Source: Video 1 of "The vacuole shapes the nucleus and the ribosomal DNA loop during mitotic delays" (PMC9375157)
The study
The authors arrest Saccharomyces cerevisiae before anaphase ("mid-M"), mainly with the microtubule-depolymerising drug nocodazole, and examine the shape and organisation of the ribosomal DNA (rDNA) array, a long repeat on chromosome XII, and of the nucleus around it.

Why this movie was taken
It is part of the fine description of the rDNA in arrested cells. The rDNA is labelled with Net1-GFP (green), an rDNA-binding protein; nothing else is labelled. One rDNA array with a horseshoe-like loop shape was chosen in a mid-M-arrested cell. Cells were spread on a slide and filmed immediately after the coverslip was placed, on an Airyscan confocal microscope in superresolution mode (about 120 nm lateral resolution). Single panel, 60 frames about 18 s apart, about 17.6 min in total; elapsed seconds are printed at top left. Scale bar 1 µm. The caption does not say whether frames are single planes or projections.

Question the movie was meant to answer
How do the overall shape, length and fine structure of the rDNA loop behave over time in an arrested cell?

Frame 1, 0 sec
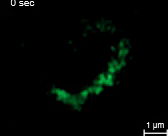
The rDNA array is about 150 tandem repeats (1-2 Mb) on chromosome XII and normally forms the core of the nucleolus, at one side of the nucleus against the envelope. Net1 binds along the repeats, where it helps silence them and holds the phosphatase Cdc14 until anaphase, so Net1-GFP traces the array's path. Nocodazole removes spindle microtubules, and the checkpoint then blocks anaphase: the array is replicated, and cohesin should still hold the sisters together. In other work, condensin compacts mitotic rDNA into a line or loop. The movie asks whether such a loop is a fixed structure or keeps rearranging.

Here the rDNA is already an extended, bent fibre, with roughly 5 µm of bright contour, far from the compact crescent typical of interphase. It has a short arm, a sharp bend and a long arm, curving around an unlabelled space. Net1 is uneven along it: dense clumps a few hundred nanometres across alternate with thinner bridges, and the long arm appears to zigzag, perhaps from local folding or twisting. Sister arrays cannot be told apart. The dim patches beyond the long arm may be rDNA outside the focal plane, completing the horseshoe, or Net1 at lower density; one frame cannot decide.

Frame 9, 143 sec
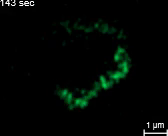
The rDNA keeps its loop while rearranging locally. Over 143 s, the short arm, bend and long arm persist with similar contour length, but the Net1-dense clumps change within tens of seconds. A large clump midway along the long arm dominates for about the first minute. Net1 is then spread over several smaller beads, next over a wider, mesh-like stretch with dark gaps, and now over a coarse zigzag. That stretch could be two partly separated strands, perhaps sisters, or one fibre coiling; Net1 alone cannot tell.

The dim patches now form an arc that recurs in place and at 125 s nearly joins the long arm, so they are probably rDNA completing the horseshoe, giving roughly 7–8 µm in all. Its dimness still fits either defocus or sparse Net1.

Probably, thermal and ATP-driven chromatin motion reshuffles short segments while condensin, cohesin and the flanking chromosome constrain the whole. Focus shifts and noise could mimic some of the finest changes.

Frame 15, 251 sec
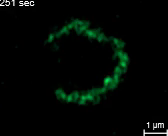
The rDNA now shows itself as one nearly continuous horseshoe, about 8 µm along its contour, with free-looking ends roughly 2 µm apart. The far arm stays faint and broken until about 215 s, then brightens along most of its length within 18-36 s and joins the long arm, whose Net1 signal becomes more even. Such a coordinated change is probably the loop tilting, or the focus shifting, so that both arms lie in focus. Fresh Net1 loading seems less likely, so defocus now better explains the earlier dimness than sparse Net1.

The sharp bend persists to 233 s, then opens into a shallow curve by 251 s, so it is a flexible part of the fibre, not a fixed hinge, though tilt could exaggerate this. Net1-dense clumps keep changing between frames, and one now bulges inward. The array therefore probably has a stable overall path with mobile local folds. What fills the enclosed space, other chromatin or perhaps a vacuole indenting the nucleus, remains unlabelled.

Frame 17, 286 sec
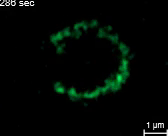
The rDNA keeps its horseshoe path while short stretches refold, and its outline becomes rounder at a similar contour length of about 8 µm. The inward bulge, a compact Net1-dense clump at 251 s, broadens by 269 s and by 286 s is a low swelling beside a new bright bead. It was therefore probably a transient local fold or coil that relaxed, though Net1 cannot show which repeats moved.

The neighbouring stretch toward one end narrows into a smoother fibre. The opposite arm becomes more beaded, and its gap shifts position between 269 and 286 s. These interruptions are therefore more likely thin or out-of-focus segments than breaks in the array. At the tip of that arm, a faint patch becomes a short inward hook, so the terminal repeats, or a fold near them, may be turning back or coming into focus.

The rounder course suggests that a curved boundary guides the array, possibly the nuclear envelope, but none is labelled.

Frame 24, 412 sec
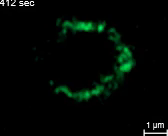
The rDNA keeps its horseshoe for another two minutes, at about 8 µm of contour with ends roughly 2 µm apart. It neither shortens nor separates into two masses, consistent with the arrest holding. Condensin and cohesin probably preserve this overall path while local chromatin motion reshapes it.

The curve opposite the opening is the liveliest region. Its Net1 clumps form a zigzag at 322 s, surround a small dark gap at 358 s, zigzag again by 376 s and gather into a broad dense clump by 412 s, beside a stretch that looks thin and split. Such reversible folding fits a coiled or twisted fibre, but sister arrays parting and re-pairing would look similar.

The far arm fades by 322 s, then recovers, while the rest stays bright, again favouring tilt or defocus over Net1 loss. Its terminal hook also disappears and returns, so it is probably a recurring bend. By 412 s this arm is straighter with an angular corner, so the rounder outline at 286 s was temporary and is weak evidence for a guiding boundary.

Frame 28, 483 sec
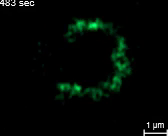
The rDNA holds its horseshoe for another 71 s, at roughly 7.5-8 µm of contour with ends still about 2 µm apart. It shows no progressive shortening, so its lengthwise compaction looks steady while local folds turn over.

The curve opposite the opening again refolds fastest. Its dense clump resolves by 430 s into a slimmer fibre with two Net1 peaks, and the neighbouring stretch that looked split becomes continuous, so that split was temporary. A knob then projects outward at 448 s, is drawn back into a zigzag by 466 s, and gives way by 483 s to a ring around a gap about 0.2 µm wide. A similar gap appeared at 358 s, so this segment probably opens and closes repeatedly, as an untwisting coil or briefly parted sisters.

Folds bulging both inward and outward argue against a rigid wall pressed along this curve, though a pliable envelope could yield. Near one end, Net1 gathers into two clumps beside a fainter, looser stretch.

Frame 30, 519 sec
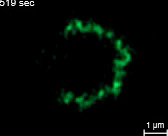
The rDNA keeps its horseshoe, still about 7.5-8 µm along its contour, while the local folds turn over once more. In the curve opposite the opening, the ring closes within 18 s into a Net1-dense clump pushed inward. By 519 s the same region has relaxed into a slimmer fibre that swings outward and doubles back in a tight S-bend, its gap now open toward the enclosed space. That looks more like one fibre folding than two sisters parting, so it tilts the earlier choice toward coiling. Closely paired sisters bending together would look the same, however.

The arm nearest the fainter end moves outward by a few tenths of a micrometre, and the ends widen from about 2.2 to 2.8 µm, mostly by 501 s. The loop is therefore probably flexible at large scale too, although tilt could contribute. Along this arm, Net1 first gathers into a broad clump, then spreads into an arc separated from a terminal clump by a thin gap, probably a sparse or defocused stretch.

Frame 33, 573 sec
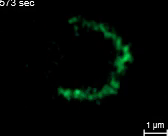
The rDNA stays one horseshoe of about 7.5 µm, with ends about 3 µm apart, while its local packing turns over within single 18 s steps. In the curve opposite the opening, the S-bend becomes a ring around a small gap at 537 s, then a slimmer zigzag by 555 s that persists, with denser Net1, to 573 s. A fold turning over or touching itself would explain this sequence, though sisters parting and re-pairing remain possible.

At the neighbouring corner, the Net1-dense clump disperses by 537 s, thins to a faint bridge with a short spur at 555 s, and is thick again by 573 s. The repeats there probably unfold and recompact, or leave focus and return. The gap before the terminal clump closes by 555 s, so it was not a lasting break, and that arm straightens, shifting inward by about 0.3 µm.

The opposite arm also straightens. Its end gathers into a dense clump at 555 s, then looks thin and broken with an inward hook, probably from unfolding or tilt.

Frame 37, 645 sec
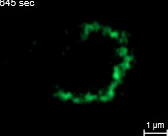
The rDNA keeps its single horseshoe, roughly 7-7.5 µm long, but bends more sharply between the arm with the brighter end and the curve opposite the opening. At 591 s this corner is a broad, thick arc. By 609 s a straighter, slimmer fibre meets the arm at a tight V with a short outward spur, and by 627-645 s the V has opened into a near right angle. The repeats there probably doubled back and then partly unfolded. With the earlier bend that opened, this suggests that kinks form and dissolve within tens of seconds. It argues against a stiff boundary, but an envelope that fits closely around the fibre could bend with it.

A gap of about 0.3 µm cuts the far side of the curve at 609 s and closes by 627 s, so it was a sparse or defocused stretch. The opposite arm's end straightens, clumps, then hooks inward again, supporting a recurring terminal bend. Net1 along the brighter-ended arm now forms separate beads about 0.5 µm apart, but their positions keep changing, so they are probably transient folds rather than fixed domains.

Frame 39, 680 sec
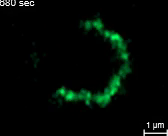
The rDNA smooths back into a rounder horseshoe as its kinks relax, mostly within the first 18 s. In the curve opposite the opening, the zigzag and its inward Net1-dense bead give way by 662 s to a slim, beaded arc. The near right-angled corner rounds off by 680 s into a thicker, denser stretch, so its repeats probably refolded or coiled more tightly. The inward terminal hook on the opposite arm is replaced by small clumps, again behaving as a reversible bend.

In the brighter-ended arm, the beads fuse into a broad clump near the tip by 662 s, then resolve into two clumps and a short outward spur. This supports transient folds rather than fixed domains.

The contour is now roughly 7-7.4 µm, against about 8 µm up to 483 s, so the steady length has probably begun to give way. Total Net1 has not fallen; it is about a quarter higher than at 483-555 s. Denser packing or better focus fits that better than a stretch of rDNA leaving view, although tilt and hidden coiling remain possible. The ends stay slightly over 3 µm apart.

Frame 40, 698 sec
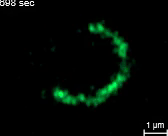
The rDNA stays one horseshoe, but Net1-dense material is redistributed along most of it within 18 s. The thick corner between the brighter-ended arm and the curve opposite the opening straightens into an oblique, dense band about 0.3-0.4 µm wide, with its brightest Net1 now further toward the curve. Its repeats have probably stayed folded or coiled while the bend itself relaxed, so local packing and large-scale bending can change separately.

Beyond this band, the curve thins to a faint bridge, while Net1 gathers in a clump on the opposite arm's side. The outward spur on the brighter-ended arm is gone and a bead sits on its inner side, fitting a flexible zigzag rather than a fixed branch.

The opposite arm's tip draws in by about 0.4 µm, leaving two compact clumps. The visible contour is now roughly 6.5 µm, modestly favouring shortening, but a tip folding or leaving focus would look the same. The ends remain about 3 µm apart.

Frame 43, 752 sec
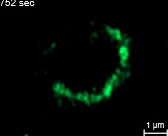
The rDNA remains one horseshoe while its kinks form and dissolve within 18 s steps. The corner between the brighter-ended arm and the curve sharpens by 716 s, smooths into a beaded arc by 734 s, and is angular again by 752 s, beside a short, Net1-dense rod. This segment probably bends repeatedly because its local packing keeps changing. In the curve, the pale bridge becomes a small isolated clump at 734 s, then a narrow junction with a faint strand running outside the main fibre. That could be an unfolded loop, a loosened coil or one sister briefly displaced.

The opposite arm's tip draws back by about 0.7 µm, cutting the visible contour to about 6.2 µm. The arm itself hardly shortens: about 2.4 µm still lies between the pale junction and the tip, while the junction comes about 0.5 µm closer to the brighter end. If it is the same stretch of repeats, the array is being drawn around the curve as its other side packs more tightly. Faint Net1 patches near the tip's former position hold only 2-3% of the signal, so terminal repeats leaving focus explain little. Total Net1 dips by about a sixth, however, so some loss of focus is likely.

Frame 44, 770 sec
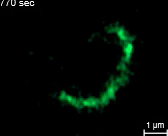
The rDNA stays one horseshoe, with a visible contour still a little over 6 µm and ends about 3.6 µm apart, but its interrupted stretches rejoin within 18 s. At the narrow junction in the curve, the main fibre and the faint outer strand give way to a continuous, broader and dimmer zigzag, bulging first inward and then outward. A loosened coil settling into a new fold fits well, though a briefly displaced sister re-pairing would look similar.

The Net1-dense rod at the neighbouring corner loses its sharp outline and merges into a gentler bend, so its repeats have probably partly unpacked. The brighter-ended arm's beads also join into a smoother fibre, again arguing against fixed domains. Its tip slims and draws in by about 0.4 µm.

The opposite arm's tip stops retreating. A faint Net1 arc persists beyond it, so a few terminal repeats may be sparse or out of focus, but it holds only about 2% of the signal. Total Net1 rises by about a tenth at the shorter length, so denser packing now explains the shortening better than a long hidden stretch, although tilt remains possible.

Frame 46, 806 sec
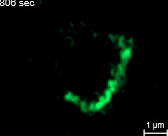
The rDNA keeps its single horseshoe while the curve opposite the opening loosens again. By 788 s the dim zigzag opens into a ring around a gap 0.2-0.3 µm wide, with a thin strand running outside it. By 806 s the gap has narrowed to a small dark spot in a faint, diffuse stretch. The fold seen at 770 s had therefore not settled. This ring lies in the pale stretch, about 64% of the way along the array's Net1 from the brighter end; those at 358 and 483 s lay near halfway, in denser fibre. Probably different groups of repeats can open, by uncoiling or by sisters briefly parting.

At the neighbouring corner, the repeats first look beaded, then join by 806 s into a dense, stepped band over 1 µm long, as expected if short folds stack into a coil.

The opposite arm dims and its end frays into short prongs, while the brighter-ended arm's tip draws in by about 0.25 µm. The visible contour falls to about 5.5 µm, yet total Net1 is unchanged from 770 s, so the signal per micrometre rises. Local compaction fits this better than defocus. Scattered faint patches beyond the frayed end hold under 2% of the signal and may be noise.

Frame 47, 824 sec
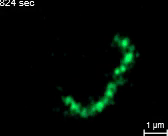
The rDNA stays one horseshoe, with a visible contour of about 5.5 µm and ends about 3.4 µm apart, so the recent loss of length pauses. Its Net1-dense regions redistribute again. The stepped band at the corner resolves into two clumps joined by a dimmer bridge, so the suspected coil stack was short-lived and probably partly unfolded.

In the weak stretch of the curve, Net1 concentrates into two small beads beside a faint ring around a gap of about 0.15 µm. Compact folds now abut an open one, consistent with local coiling, though briefly parted sisters could also form the ring.

The opposite arm's frayed prongs give way to a compact clump and a short inward hook, so the fraying was reversible. The brighter-ended arm closes its gaps and shifts outward by about 0.2 µm.

The scattered patches beyond the frayed end have vanished with no change in total Net1, so they were probably noise or loose Net1 rather than a hidden part of the array.

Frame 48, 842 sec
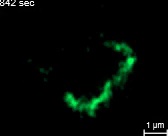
The rDNA stays one horseshoe, and its repeats again shift between dense and open packing within 18 s. At the corner beside the brighter-ended arm, the two Net1-dense clumps merge into a slim, stepped fibre about 1.4 µm long that ends in a short outward knob. Their repeats have probably partly unfolded and spread along the axis, leaving a kink at the knob. The adjoining part of that arm fades into a faint, arched bridge, while its tip condenses into a short rod.

In the weak stretch of the curve, the two beads and small ring give way to a broad, dim mesh, with hints of parallel strands. The compact folds there were therefore short-lived; a loosened coil or briefly parted sisters could both give this look.

The opposite arm's terminal hook reaches inward by roughly 0.5 µm, bringing the ends to about 2.8-3 µm apart. The visible contour, about 5.5 µm, is nearly unchanged, because the weak stretch now lies closer to the brighter end, roughly 3 µm away. The tip's return shows reversible folding or tilt over about 0.5 µm; most of the lost length has not come back, so lasting compaction remains likely.

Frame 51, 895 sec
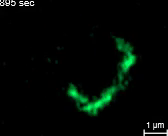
The rDNA stays one horseshoe, with contour near 5.3 µm and ends about 2.8 µm apart, while its two arms change in opposite ways. The opposite arm's terminal hook thins at 859 s, leaves faint wisps by 877 s and is almost gone at 895 s, so those repeats have probably unfolded or tilted away. Meanwhile the brighter-ended tip extends by about 0.4 µm toward the opening, mostly by 877 s, which argues against uniform compaction.

The weak stretch of the curve is again the most open. Its mesh thins to small beads, spreads into a faint patch, then becomes a slim strand with faint material outside it. Next to it, the opposite arm forms two clumps that rejoin within 18 s, so that gap was not a break.

The corner rounds, then sharpens. By 895 s a thin fork surrounds a tiny gap where the brighter-ended arm joins it, so the weak stretch is not the only site that opens; a loosened coil or briefly parted sisters remain possible.

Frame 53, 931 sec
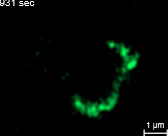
The rDNA keeps its single horseshoe, with a visible contour still near 5.3 µm and ends about 2.6 µm apart, so it shows no net shortening while its folds move. The weak stretch of the curve is interrupted by a gap of about 0.3 µm at 913 s, as Net1 forms a compact, round clump beside it on the opposite arm. By 931 s a thin, beaded bridge about 1 µm long rejoins the two sides. The repeats there were probably sparse or out of focus rather than broken; slack drawn into the neighbouring fold is a guess.

The oblique dense band becomes a zigzag with an outward spur, then a rounded bend closer to the weak stretch, again suggesting that the fibre has no fixed hinge. The fork near the corner is gone by 913 s, so that opening was brief.

The brighter-ended tip retreats about 0.4 µm by 913 s, undoing its recent extension. The opposite tip straightens, then regains an inward hook ending in a bead, supporting reversible folding or tilt at both ends.

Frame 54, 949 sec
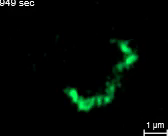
The rDNA keeps its single horseshoe, with contour still about 5.5 µm, as the brighter-ended arm swings outward and its packing turns over. That arm's Net1-dense clumps all move the same way by about 0.35 µm, while the opposite arm's move only about 0.15-0.2 µm in a partly shared direction. Part of this is therefore probably drift of the nucleus or cell, and the rest bending of the arm. The ends widen to about 3 µm.

Along this arm the broad block becomes a cup-shaped clump with a dimmer centre, and the dense, rounded bend splits into short, crosswise beads about 0.4 µm apart. This looks like a coil or zigzag loosening, though paired sisters remain unresolved.

The weak stretch thins again: its bridge breaks into faint patches while Net1 gathers in a bead beside the opposite arm, as it did at 913 s. These repeats have probably unfolded or left focus rather than broken. The opposite tip's bead also fades to a wisp, so that hook remains unstable.

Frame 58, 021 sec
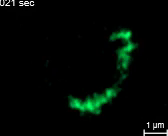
The rDNA stays one horseshoe, about 5.4 µm long with ends near 3 µm apart, as material unpacks from the opposite arm's dense folds. By 985 s this arm holds two compact Net1 clumps, the outer one curled around a small gap. By 1021 s the outer clump has opened into an inward hook about 0.8 µm long, and the inner one has become a dimmer fork reaching toward the weak stretch.

That stretch breaks into faint patches at 967 s, then by 1003 s shows two thin, roughly parallel strands around a narrow slit, and at 1021 s a single faint thread. Strands of similar brightness fit briefly parted sisters as well as a loosened coil, so my earlier lean toward coiling should be held loosely.

The corner beside the brighter-ended arm straightens by 985 s and stays relaxed while its packing changes from a thick block to a mesh to a toothed zigzag. The two ends move in different directions, so drift alone cannot explain the change.

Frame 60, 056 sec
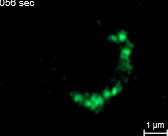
The rDNA keeps its single horseshoe, about 5.3 µm of visible contour with ends near 3 µm apart, while its fibre goes from smooth to beaded. At 1039 s the opposite arm's hook merges into a rounded bend and one thin strand bridges the weak stretch. By 1056 s Net1 has gathered into compact beads along the opposite arm and, about 0.3 µm apart, beside the weak stretch, whose bridge breaks into faint patches. Short folds have probably tightened while the repeats between them thinned or left focus. The single strand fits re-paired sisters or a stretched coil equally well. The brighter-ended arm opens a notch, then packs into a broad clump.

Visible contour fell from about 8 µm, slowly after 483 s and fastest between about 680 and 800 s, then levelled off. Over the same period total Net1 did not fall, and Net1 per micrometre rose by about half. Bleaching or a lost stretch would lower the total, so lengthwise compaction is the better explanation, although tilt through the optical section is not excluded. The horseshoe therefore outlasts its local folds, but its length is not fixed.

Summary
In the arrested cell, the replicated rDNA array stays one open horseshoe, probably because condensin, cohesin and the flanking chromosome constrain it while thermal and ATP-driven motion reshuffles short segments. None of these factors is labelled. Net1-GFP shows a bright, bent fibre of about 5 µm at 0 s, with faint patches where the opposite arm later appears. By 251 s both arms form a horseshoe of about 8 µm, more likely through tilt or refocusing than growth. Net1-dense clumps, zigzags, kinks and small rings form and dissolve, often within one 18 s step. Bends move or open, so the fibre has no fixed hinge. Visible contour holds near 8 µm to 483 s, eases to about 7.3 µm at 600-645 s, falls to about 6.2 µm at 752 s and 5.5 µm at 806 s, then stays near 5.3 µm. Total Net1 does not fall with it, so signal per micrometre rises by about half: the array probably compacts lengthwise. The ends widen from about 2 to 3 µm. The array never separates into two masses, consistent with the arrest holding.

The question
Largely. Overall shape lasts: the horseshoe is recognisable from 251 s to 1056 s (see 483, 698, 842 and 1056 s), although bends sharpen and relax and the loop opens wider. Length has two phases: nearly steady for the first 8-10 min once both arms are in view, then about a third shorter over the next few minutes. Other movies from this study, lasting about 10 min, also show loops with steady length, so the later shortening may need longer imaging. Fine structure is clearly dynamic: the ring at 483 s, the smooth band at 698 s, the stepped fibre at 842 s and the beads at 1056 s are different states of one loop. Changes between neighbouring frames mean 18 s sampling probably misses faster ones, and noise could mimic the smallest. Sister arrays are unresolved, and this is one cell without depth information.

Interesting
1. The shortening is uneven. A pale stretch, about two thirds of the way along the array's Net1 from the brighter end, can be followed, with some ambiguity at 573-662 s. From that end to the pale stretch the fibre shrinks from about 5.3 to 3.0 µm with nearly the same Net1; beyond it, about 2.4 µm hardly changes. The opposite tip's retreat is therefore probably the array being drawn around the curve. I favour local compaction moderately; tilt is the main rival. Fast 3D imaging with flank and internal operator markers would test it.

2. The shortening could be a stress response to illumination or the coverslip; this is a guess. In other work, heat rapidly and reversibly shortens mitotic rDNA loops, and oxidative stress, starvation or rapamycin also hypercondense rDNA (PMC7054013). Varying light dose, and comparing cells held under the coverslip unlit, would separate these.

3. Rings open at more than one place: near the middle of the array's Net1 at 358 and 483 s, in the pale stretch at 788 s. I am fairly sure of the gaps and unsure of the cause, a loosened coil or sisters briefly parting. Operator arrays at both sites, or depleting cohesin or condensin separately, would help.

4. The enclosed space stays essentially free of Net1. In other work from these authors the vacuole occupies the space under such loops (PMC10298490), which probably holds here too, but it is unlabelled. Co-imaging envelope and vacuole markers would show it.

